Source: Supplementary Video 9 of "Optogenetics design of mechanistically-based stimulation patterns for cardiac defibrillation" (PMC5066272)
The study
The authors built an optical platform that maps electrical activity across whole, isolated, perfused mouse hearts while stimulating chosen areas of the surface with blue light. The hearts express the light-gated channel ChR2(H134R)-tdTomato in cardiac muscle; contraction is blocked with blebbistatin. The aim is to test light patterns for stopping ventricular tachycardia.

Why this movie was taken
Before treating arrhythmias, the authors recorded responses to four light patterns (single point, single barrier, triple barrier, whole left ventricle). By video order this should be the whole left ventricle pattern (473 nm, spot about 6.5 mm wide), but the file's caption does not say so. Wide-field view of one heart loaded with the red-shifted voltage dye di-4-ANBDQPQ. Colour shows fluorescence change (ΔF/F0): cyan is baseline, red is electrical activation. No averaging was applied, so pixel noise is expected. 2,000 frames per second; printed clock 0.0 to 74.5 ms; about 0.1 mm per pixel. When the light pulse falls in the clip is not stated.

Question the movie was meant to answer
Where and when does electrical activation appear across the heart surface with this light pattern, and how does it develop over time?

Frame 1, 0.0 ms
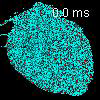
The mouse ventricles are electrically quiet, in the resting interval between beats. The dye reads baseline across the whole visible surface, and the isolated pixels at activation level are scattered without forming a patch or front, as expected of unaveraged noise. The base with its atrial remnants and vessels probably lies at the upper end and the apex at the lower one, though no landmark confirms this.

At rest, inward-rectifier potassium current holds ventricular myocytes near −80 mV. Once a cell reaches threshold, sodium channels open within a millisecond, and current passing through gap junctions recruits its neighbours, so excitation normally spreads as a wave. In sinus rhythm the Purkinje network distributes that wave, and in mouse the surface activates within several milliseconds. di-4-ANBDQPQ in the membranes reports this depolarisation, while blebbistatin uncouples it from contraction, so signal changes should reflect voltage rather than motion.

These myocytes also carry ChR2, a cation channel that passes inward current under blue light. Illuminating a broad area, probably the left ventricular wall, should bring many cells to threshold together instead of relying on conduction from one site. The test is whether activation arises almost at once across the lit region, and whether unlit muscle follows by propagation. Nothing here shows that the light is on yet.

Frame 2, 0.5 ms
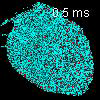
The ventricular myocytes remain at rest across this half millisecond, with no patch or front of depolarisation anywhere on the visible surface. The few pixels that read as activated at 0.0 ms are mostly replaced by others elsewhere, including toward the presumed apex, where they are slightly more numerous but still isolated. Excited muscle could not behave this way: a mouse ventricular action potential lasts many milliseconds, and gap-junction coupling would make neighbouring cells depolarise together, so a real focus would persist and widen by a few pixels per frame at typical conduction speeds. This is detector noise.

The quiet surface does not settle whether the light is on. ChR2 opens within about a millisecond, but its current must then charge the myocyte membranes to threshold, which usually takes several milliseconds more, and a small subthreshold depolarisation would be hidden in this noise.

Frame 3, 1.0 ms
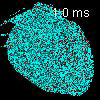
The ventricular muscle is still at rest, and no group of myocytes has fired by 1.0 ms. The activated-level pixels in the flank where they are densest are again single and have changed position since 0.5 ms, whereas a myocyte that had fired would stay depolarised and pull its coupled neighbours along. That flank was already the more speckled one at 0.5 ms, so its density probably reflects weaker dye signal, and therefore noisier ΔF/F0, rather than early depolarisation.

Three quiet frames also mean that no spontaneous or conducted wave is crossing this face of the heart. With sodium channels presumably recovered from inactivation, the muscle should be fully excitable, so a later response would start from rest rather than from the tail of a previous beat. Whether ChR2 current has begun to flow still cannot be told.

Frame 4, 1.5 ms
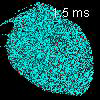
The ventricular myocytes stay at rest through 1.5 ms, with no activated patch or front anywhere on the visible surface. None of the strongest activated-level pixels in the noisier flank at 1.0 ms has grown into a group. The new ones are again scattered, apart from a short run of two or three near its inner border. A run that small is expected by chance among so many noisy pixels. If it were a true focus, its myocytes should still be depolarised in the next frame, and coupling should have widened the patch by about two or three pixels, assuming typical mouse conduction of around 0.5 mm per ms.

If the light is already on, the ChR2 current has not yet brought any resolvable area of muscle to threshold. If it is not, this is simply continued diastolic rest, and the frames cannot separate the two.

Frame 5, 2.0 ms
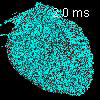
The myocytes in the noisier flank may be starting to depolarise, but no area of muscle has clearly fired by 2.0 ms. Activated-level pixels there are somewhat more numerous than at 1.5 ms and loosely gathered over a couple of millimetres in its middle, yet they remain single or paired, with baseline pixels between them. The short run at the flank's inner border has not persisted or widened, so it was noise rather than a focus.

A loose scatter is what broad light could produce first: ChR2 current would lift many myocytes toward threshold together, and noise would push some pixels over the display cutoff before the tissue as a whole. A point source or arriving wave should instead give a compact patch or an edge. Weak dye signal in this flank could still explain the increase by chance. If the depolarisation is real, the gaps should fill within the next frame or two; the rest of the surface remains at rest.

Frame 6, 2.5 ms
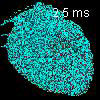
A small area of myocytes in the mid-ventricular wall may be starting to depolarise at 2.5 ms, although none has visibly fired. The loose gathering of activated-level points in the noisier flank at 2.0 ms has thinned out and its strongest members have returned to baseline, so those points were noise; myocytes that had fired could not repolarise within half a millisecond. Just inside that flank, however, a patch roughly 1.5 to 2 mm across reads slightly above rest when its points are taken together, and it is larger than the chance patches of the earlier frames.

A faint, shared rise without any fully activated group is what subthreshold charging would look like. ChR2 current spread over many coupled membranes would probably lift them together before any reached the regenerative sodium upstroke. A wave approaching from deeper layers could also start this way. One frame at this noise level cannot establish either, and the rest of the visible surface remains at rest, with no wave entering from its edges.

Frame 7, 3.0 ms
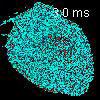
The myocytes of the mid-ventricular wall, just inside the noisier flank, are probably starting to depolarise, though no continuous area of muscle has fired. At 3.0 ms the faintly raised patch of 2.5 ms is still there, stronger and now roughly 2 to 3 mm across, with activated-level points gathered in it and a few short runs. Most of the surrounding muscle stays at baseline. Individual points still differ from frame to frame, so single points remain noise-dominated and the evidence is the persistence of the territory as a whole.

A patchy rise over millimetres, with no edge advancing from one point, is what ChR2 current would probably produce while charging many coupled membranes towards threshold under broad light, strongest where light is brightest. A wave rising through the wall from deeper muscle could look the same on the surface. Weak dye signal with chance clustering is now less likely but not excluded. Real depolarisation should persist here and fill in over the next frames.

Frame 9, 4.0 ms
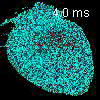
The myocytes across the middle of the ventricular surface, toward the presumed base, are probably depolarising now, although none of this territory has fired as a continuous area. Activated-level pixels stay gathered there through 3.5 ms, and by 4.0 ms they spread over a band roughly 4 mm wide where baseline pixels have thinned. Individual pixels still flicker, and the short runs lying toward the apex at 3.0 ms did not persist.

This regional persistence makes pure noise or weak dye signal less likely than I suggested earlier. The rise is gradual, patchy and broad, with no sharp front. That fits ChR2 current charging many coupled membranes together, earliest where light or channel expression is strongest, while surrounding muscle loads them through gap junctions. A wave rising from deeper layers could also look diffuse at first. Scattered activated-level pixels near the apex and base have no matching history, so I would not call those sites active. A regenerative sodium upstroke should soon fill the band.

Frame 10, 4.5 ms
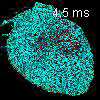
The myocytes of the middle band are depolarising further, and I now take this as a real response. By 4.5 ms activated and intermediate signal is denser across the same 4 to 5 mm, and the territory has nearly doubled in area since 4.0 ms, to roughly 14 square millimetres. Most of the new thickness is on its basal side; the apical edge has hardly moved. The small groups nearer the apex at 4.0 ms did not persist, so they were noise.

The territory grows while its interior also gains signal, which suggests many myocytes are rising together rather than one edge sweeping past. ChR2 current under broad light would probably do this, with gap junctions sharing charge into the margins. A wave breaking through from deeper layers remains possible, as the growing margin is too ragged to time.

Baseline points still lie throughout the band, so the full upstroke is not yet evident. The dye signal also pools light from several cell layers, so myocytes firing at slightly different times would blur even a fast sodium upstroke. The surrounding muscle remains at rest.

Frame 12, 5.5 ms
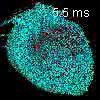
The depolarised territory is holding and spreading through the mid-ventricular wall, but most of it has still not reached a uniform upstroke. At 5.0 ms activated-level pixels were densest along the basal half of the band. By 5.5 ms fewer read at full activation there, yet intermediate values have replaced more baseline, and a small compact group has appeared at the band's end away from the noisier flank, with a loose trail toward the apex. The drop in peak pixels is unlikely to be repolarisation, since the territory around them keeps its raised signal; noise, perhaps with video compression, explains it better.

Growth at the far end and toward the apex, with no narrow edge sweeping across, still favours many myocytes charging together under ChR2 current, some parts lagging where light or expression is probably weaker. The compact group could be a local site reaching threshold, but one frame cannot establish that. Muscle nearer the base and apex shows no sustained response.

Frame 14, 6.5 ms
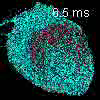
The depolarised territory is now joining into a broad arch, and parts of it have probably reached the sodium upstroke. The compact group at the end away from the noisier flank has persisted and lengthened toward the apex by 1 to 2 mm, so it was real activation rather than noise. Myocytes on the basal side of the band form larger activated patches at 6.5 ms, and the rise now extends down the noisier flank. The points scattered over other muscle at 6.0 ms vanished.

The muscle enclosed by the arch, toward the apex, remains mostly at baseline, so the response is not uniform. The arch spans several millimetres and could trace part of a 6.5 mm light spot, with the muscle beyond its basal and lateral limits unlit, although compression exaggerates its straight edges. Why the enclosed myocytes lag is unclear: weaker light, lower ChR2 expression or greater electrical load are possible. Conduction from the active rim, or direct ChR2 current, should bring them to threshold next.

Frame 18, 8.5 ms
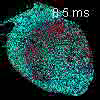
The myocytes at the basal crown of the arch have now very probably fired. A compact patch of about 1 to 1.5 mm has held full activation since 7.0 ms, as expected once sodium channels have driven the upstroke and the cells stay depolarised. From there the response extends apically and inward. By 8.5 ms the limb away from the noisier flank has reached close to the ventricular margin, roughly 1 mm further than at 6.5 ms, and much of the enclosed muscle has lost its baseline signal, though it still reads as mixed.

That pace, near 0.5 mm per ms, is what gap-junction conduction typically gives in mouse ventricle, so I now give propagation more weight than simultaneous charging. Graded delays under uneven light could mimic it, and a wave starting elsewhere is not excluded. Blocky compression makes the margins, and so the speed, approximate. Apical and far basal muscle remains mostly at rest, presumably still excitable.

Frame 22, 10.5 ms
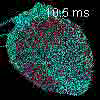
Excitation is now spreading outward from the mid-ventricular wall, recruiting myocytes that were at baseline at 8.5 ms. On the side away from the noisier flank, depolarised territory gains roughly 1 mm toward the lateral margin. It also extends nearly as far toward the base, where a new activated strip lies beyond the old crown. The limb at the ventricular margin fills and moves apically, with dense activation there from 9.5 ms. The enclosed muscle becomes more mixed, leaving the apex as the main resting area along with a lateral rim and the basal corner.

Ordered recruitment at about 0.5 mm per ms strengthens the case for gap-junction conduction, probably out of directly lit muscle, though the light's limits are unknown.

Much of the crown's compact patch has become mixed since 8.5 ms, so compression may have exaggerated its uniformity in my last note. Rapid early repolarisation, typical of mouse action potentials, could contribute, but noise this strong cannot establish it.

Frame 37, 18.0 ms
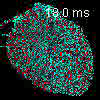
Excitation has reached every margin, and the muscle that fired first is only beginning to repolarise behind it. Myocytes of the lateral rim pass half of their signal rise at about 10 to 11 ms, and those of the apex and basal corner at about 11 to 13 ms. By 13 ms essentially the whole visible surface is depolarised, roughly 9 to 10 ms after the mid-wall. Outer areas still gain signal until about 14 to 16 ms, probably because the dye pools light from layers that fire at different times.

Meanwhile the basal crown falls to about three quarters of its peak by 13 ms and under two thirds at 18.0 ms, and the first-active mid-wall to about four fifths. This partial early decline is what transient outward and other fast potassium currents produce in mouse myocytes; elsewhere, early repolarisation in mouse hearts follows the activation front (PMC7953022).

Averaged over the surface, the signal at 18.0 ms is still above nine tenths of its highest level and remains strongest toward the lateral rim. The scattered look is sharpened by video encoding and is not new firing. ChR2 current does not hold the early muscle at full signal, but the slow decline leaves open whether any persists.

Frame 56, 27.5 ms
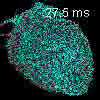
The ventricular muscle is repolarising slowly after one wave, and at 27.5 ms it is only about halfway back, with no second activation. Averaged over the surface, the signal falls from above nine tenths of its highest level at 18.0 ms to about two thirds at 24 ms and somewhat under 60% at 27.5 ms. The points at full activation level vanish much earlier, so the muscle looks nearer to rest than it is.

Recovery does not simply repeat the order of activation. The apex, among the last to fire, has lost more than half of its signal by 23 ms, only about 11 ms after its upstroke. The first-active mid-wall takes about 23 ms to do so, while the late-firing lateral rim still holds about 70% at 27.5 ms. Action potentials therefore probably differ in length between regions, as different potassium currents would produce; in mouse, late repolarisation is known to follow its own pattern (PMC7953022).

The slow phase fits the low late part of a mouse action potential, with deeper layers and perhaps residual ChR2 current contributing. The small groups that remain change place and neither persist nor spread, so no re-entry or new focus is evident.

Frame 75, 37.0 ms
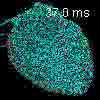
The ventricular muscle continues to repolarise, but slowly, and it is not yet at rest at 37.0 ms. The surface signal falls from somewhat under 60% of its highest level at 27.5 ms to about 45%. The lateral rim stays the most depolarised area, at about 60% of its peak, and only passes half recovery some milliseconds later than the rest; the apex, mid-wall and flank lie between about 30 and 45%. Single points at activated level thin out, and the few at the lateral margin near the apex recruit no neighbours, so weak edge signal explains them better than a focus.

The decay is much slower than the early fall in the crown. In mouse ventricle, fast potassium currents end the peak early, and calcium and exchanger currents then hold a low late phase until the remaining potassium currents win. That is the likely explanation here. ChR2(H134R) closes over roughly ten to a few tens of milliseconds after light ends, so residual current could also add to the tail.

While the cells stay partly depolarised, many sodium channels probably remain inactivated, so excitability is still incomplete. No re-entrant front or sinus beat appears to test it.

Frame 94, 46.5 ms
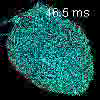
The ventricular muscle is still repolarising from 37.0 to 46.5 ms, and no new front crosses it. The surface signal falls from about 45% to about a third of its highest level. The lateral rim passes half recovery near 41 ms and then comes close to the rest of the wall, so regional differences are shrinking. The few activated-level points near the apex at the lateral margin are gone within a couple of milliseconds, and a similar group further along that margin at 45.0 ms is lost by 46.5 ms without recruiting neighbours. That supports weak edge signal rather than a focus.

This interval is several times longer than the roughly 10 ms the wave took to cross the visible surface, so an immediate re-entrant return looks unlikely, although a circuit on the hidden side cannot be excluded. The regional spread in recovery seen earlier could in principle have offered excitable tissue beside refractory tissue, but no wavefront was present to use it. The dye cannot show how many sodium channels have recovered. The absence of a sinus beat is unsurprising, since isolated mouse hearts usually beat at intervals of 100 ms or more.

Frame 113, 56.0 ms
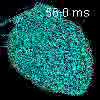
The ventricular muscle is in the last part of its repolarisation from 46.5 to 56.0 ms, and nothing follows the single wave. The surface signal declines from about a third to under a quarter of its highest level, smoothly and with little difference left between regions. Two short runs of activated-level points in the mid-wall at 48.0 ms are gone by 49.5 ms, and a few near the apex at 51.0 ms are gone by 53.0 ms, with no neighbouring myocytes recruited. The faint mixed patch in the mid-wall at 56.0 ms is no stronger than this flicker.

An early afterdepolarisation strong enough to trigger another beat would interrupt this decline with a rise that persists and spreads, and none does. Inward-rectifier potassium current probably contributes more as the cells approach rest, while sodium channels regain availability. Some of the remaining offset could also be baseline drift of the dye signal, which the movie cannot separate from a few millivolts of depolarisation, and without a second stimulus the return of excitability remains inferred.

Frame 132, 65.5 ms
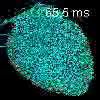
The ventricular muscle is close to rest but still losing its last raised signal from 56.0 to 65.5 ms, with no second wave. The surface average falls from under a quarter to about 15% of its highest level, with the enclosed muscle and the first-active mid-wall already near their starting value. Activated-level points become more numerous over the lateral wall at 59.0 ms, but they stay separate, shrink to a small cluster nearer the base by 61.0 ms and are gone from there by 62.5 ms. A few in the mid-wall at 62.5 ms are lost by 64.0 ms. Excited myocytes should stay depolarised for longer and recruit their coupled neighbours, as the first wave did, so this is noise. The faint mixed patch in the basal corner at 65.5 ms has no history and is no stronger.

Isolated mouse hearts at body temperature finish late repolarisation about 50 ms after the start of the QRS complex (PMC7953022); this heart's temperature is not given, and cooling would lengthen the tail. Much of the muscle has probably regained some excitability by now, so the continued quiet suggests that nothing is exciting it, but the movie does not test this.

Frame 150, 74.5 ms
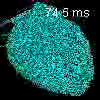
The ventricular muscle reaches near-rest from 65.5 to 74.5 ms, and the recording ends with no second wave. About 10% of the peak signal remains at the end, which could be the last of repolarisation or a drift of the baseline. Activated-level points in the mid-wall at 70.0 ms are gone by 71.5 ms, and a few in the basal corner at 73.0 ms are gone by 74.5 ms. Two loose groups at 74.5 ms, near the apex and on the opposite flank, resemble that flicker, but no later frame can test them.

The myocytes therefore made one response. Depolarisation began over a few millimetres of mid-wall at about 2.5 to 3 ms, grew into a broad arch by 6.5 ms, and reached every margin by about 13 ms. Repolarisation then took the rest of the recording, in a regional order of its own. ChR2 current probably started the response in lit muscle and gap junctions carried it further. The movie shows neither the light's timing nor its edges, so this origin is inferred. If the whole left ventricle was lit, its activation was less synchronous than expected, perhaps from uneven light, channel expression or deeper unlit muscle acting as an electrical load.

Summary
Ventricular myocytes rest until depolarising current brings their sodium channels to threshold; gap junctions then pass excitation on, and potassium currents restore rest. In this heart ChR2 can supply the first current under blue light, and the dye reports the voltage. The visible muscle was at rest until about 2.5 ms. Depolarisation then began over 2 to 3 mm of the mid-ventricular wall at 2.5 to 3 ms and grew into a broad arch by 6.5 ms, while the muscle it enclosed lagged. Excitation spread outward at very roughly 0.3 to 0.6 mm per ms and had reached the lateral rim, apex and basal corner by about 13 ms. The early muscle started to decline by about 10 to 13 ms, but full recovery was slow: somewhat under 60% of the peak signal remained at 27.5 ms, about 45% at 37 ms and about 10% at 74.5 ms. No second wave followed. ChR2 current probably started the response and conduction probably completed it.

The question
Activation appears first in the mid-ventricular wall from about 2.5 to 3 ms, over several millimetres rather than at one point. It covers about a fifth of the surface by 5 ms, half by 7.5 ms and nearly all by 13 ms, filling inward and spreading outward. It then fades slowly through the rest of the clip, and not in the order in which it arose. Broad onset followed by ordered spread fits direct ChR2 excitation plus conduction. However, the light's timing and edges are not shown, so neither latency nor the directly excited area can be measured. The signal levels come from display values and are not millivolts. The companion Video 8 starts at three separate sites and Videos 6 and 7 at one each, which leaves the whole left ventricle pattern for this movie, but that is inference.

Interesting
First, myocytes enclosed by the arch lagged at 6.5 ms, and their signal later rose only about half as far as in the crown. Under even light the interior should fire early, because its neighbours draw little charge from it. Uneven light, lower ChR2 expression or mixed signals from deeper layers could explain this. I am fairly sure of the lag, not of its cause. Overlaying the light profile and tdTomato on averaged activation maps would test it.

Second, the spread took about 9 ms, longer than sinus activation of isolated mouse ventricles (5.8 ms, PMC7953022) or than wide-area light in related ChR2 mouse hearts (4.7 ms, PMC6117584). In Video 8, three starting sites covered the surface in about 7.5 ms, so this broad pattern was not faster. The lit area may have been only partly above threshold, but hearts and temperatures may differ. Repeating all patterns in one heart at rising intensity would test it.

Third, recovery had its own map. The apex lost half its signal about 11 ms after firing, the mid-wall after about 23 ms and the lateral rim after about 30 ms. Regional potassium currents are the likely cause; residual ChR2 current or uneven depth signal could contribute. I am fairly sure of the rim-to-apex difference, unsure why. Comparing unlit, electrically paced beats in the same heart, with and without 4-aminopyridine, would separate these.

